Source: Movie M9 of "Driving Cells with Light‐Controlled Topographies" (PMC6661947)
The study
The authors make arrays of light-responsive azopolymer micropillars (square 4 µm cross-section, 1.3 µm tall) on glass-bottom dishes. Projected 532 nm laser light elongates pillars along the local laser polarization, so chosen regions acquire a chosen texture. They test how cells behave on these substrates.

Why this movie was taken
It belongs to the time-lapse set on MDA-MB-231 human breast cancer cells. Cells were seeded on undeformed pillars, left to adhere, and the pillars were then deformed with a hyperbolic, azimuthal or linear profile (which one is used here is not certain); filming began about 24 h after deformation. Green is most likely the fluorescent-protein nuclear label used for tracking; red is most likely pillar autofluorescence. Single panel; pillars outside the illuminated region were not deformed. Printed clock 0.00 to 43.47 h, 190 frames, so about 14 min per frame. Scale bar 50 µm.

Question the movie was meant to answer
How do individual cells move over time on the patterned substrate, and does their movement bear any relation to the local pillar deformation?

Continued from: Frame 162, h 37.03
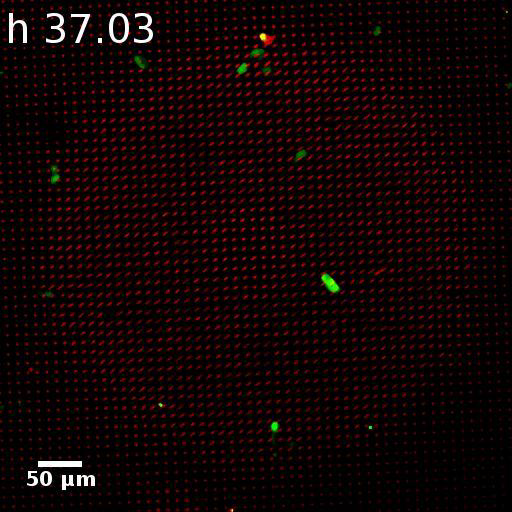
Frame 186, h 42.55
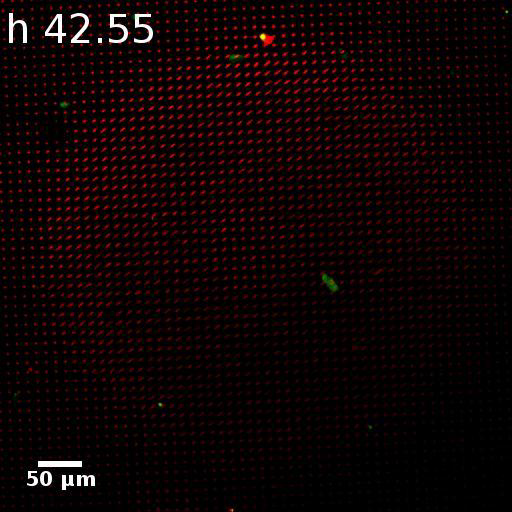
The trackable MDA-MB-231 cells keep crawling, but contact guidance now shows in only some of them. One cell leaves the group near the bright object and travels about 75 µm down-left by 41.63 h, close to the pillar axis; roughly half of that comes between 37.95 and 38.87 h, so a quick departure gives way to slower progress. Another member goes the other way, about 100 µm nearly sideways along the top margin between 37.95 and 40.25 h (roughly 45 µm/h), where the pillars are barely stretched. A third drifts about 45 µm sideways, then holds its place from 40.71 h. At the left margin, two cells climb about 75 µm, much more steeply than the pillars, perhaps because guidance is weak there. The central cell shifts about 30 µm down-left, then stalls.

Several faint lower nuclei return by 37.49 h and fade again as the nearby pillars dim, supporting focus loss over death. The lower bright body then lies about 65 µm farther down, and is dumbbell-shaped at 38.87 h; this could be late division or a weakly attached cell, since no daughters can be followed.

By 42.55 h even the stationary central object has dimmed with the nearby pillars, so the few visible nuclei do not measure survival.

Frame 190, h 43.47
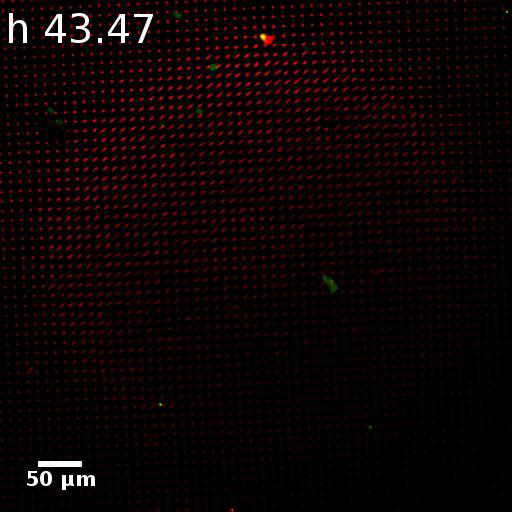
The few MDA-MB-231 cells still trackable keep crawling to the end, but contact guidance is weak in their final paths. The cell below the bright object moves about 30 µm down-left, slowly until 42.78 h and fastest before 43.24 h, and its path is shallower than the pillars. A fainter nucleus lies along the texture at 42.78–43.01 h, yet its cell then shifts about 20 µm nearly sideways and its nucleus ends compact, so alignment did not fix its route. Above the pattern, another cell travels a similar distance sideways on undeformed pillars. Two nuclei at the left margin end stacked across the axis, though fading makes their identities uncertain.

Overall, topography biases the axis of travel. Through about 36 h, roughly 60% of measurable displacements on stretched pillars lie within 30° of the pillar axis and 13% lie more than 60° from it, against about 40% and 30% on undeformed pillars; chance would give a third in each. The two ends are used equally, so polarity and neighbours probably choose direction. The average axis is about 12° shallower than the pillars, and late focus loss limits the final hours.

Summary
MDA-MB-231 cells crawl by protruding, gripping the surface and pulling the nucleus along. From other work on this line, aligned topography constrains adhesions and actin along its axis [PMC5394287]. Only nuclei are visible here, so that mechanism is inferred.

About twenty nuclei start on and around pillars stretched along one diagonal (0.00 h). Several cells run both ways near the pillar axis at roughly 30–60 µm/h, with reversals (3.68–19.09 h). Likely divisions on the pattern at 8.97–9.20, 15.41–16.10 and about 22.08 h add cells.

From 20.01 to about 32 h, neighbours repeatedly meet and separate, many along the pillars: the upper pair's gap opens from about 65 to 150 µm by 26.68 h, and the presumed daughters' from about 90 to 160 µm by 31.05 h. Others move sideways or across the axis. The lower group assembles and disperses near the pattern's edge.

After about 37 h, nuclei, pillars and the stationary central object dim together, so late disappearance probably reflects focus loss and does not measure death.

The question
Individual cells move intermittently, with runs, pauses, reversals and transient contacts, and their movement does relate to the pillars. Through about 36 h, some 60% of measurable displacements on stretched pillars lie within 30° of the pillar axis and 13% lie more than 60° from it, against about 40% and 30% on undeformed pillars. The two ends are used equally, so the cue sets an axis and no direction. The bias is present early and late, and nuclei on the pattern are also more often aligned. The clearest runs are at 3.68–8.05, 25.76–26.68 and 29.21–31.05 h.

The bias is moderate. The average axis is about 12° shallower than the pillars, for no reason visible here. Two cells cross the axis at 19.09 h before turning onto it by 21.16 h, others run sideways at 13.57 and 31.97 h, and off-pattern cells sometimes line up diagonally (22.08, 25.76 h). Clumped nuclei may swap identities, this is one field, and there is no predeformation record. The uniform pillar axis fits the linear profile.

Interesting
1. Contact changes guidance surprisingly little. Some touching cells stack off-axis before parting (20.01, 23.46 h), but overall steps near the pillar axis are only slightly less aligned with a neighbour within about 18 µm, and touching pairs themselves tend to line up along the pillars, unlike pairs off the pattern. Confidence: moderate for the trend, low for any cause. Test: compare collision outcomes on stretched and undeformed pillars, with actin and Rac reporters.

2. Large bright bodies stay round, rod-like or two-lobed for hours and shift abruptly (13.11–20.70, 25.76, 29.90–32.20 h), with no daughters followed. They could be weakly attached cells, arrested mitoses or aggregates; identities blur between frames. Confidence: moderate that they are not ordinary divisions. Test: faster imaging with membrane, chromatin and viability markers.

3. Cells almost never occupy the central band of the pattern: through about 36 h it covers about a third of the deformed area examined but holds about 3% of nuclear detections there, with the rest above and below. Deformation does not differ obviously there, and few founding cells plus neighbour attraction could explain it. Confidence: high for the gap, low for a substrate cause. Test: map occupancy across replicate patterns, with undeformed controls and adsorbed-protein staining.

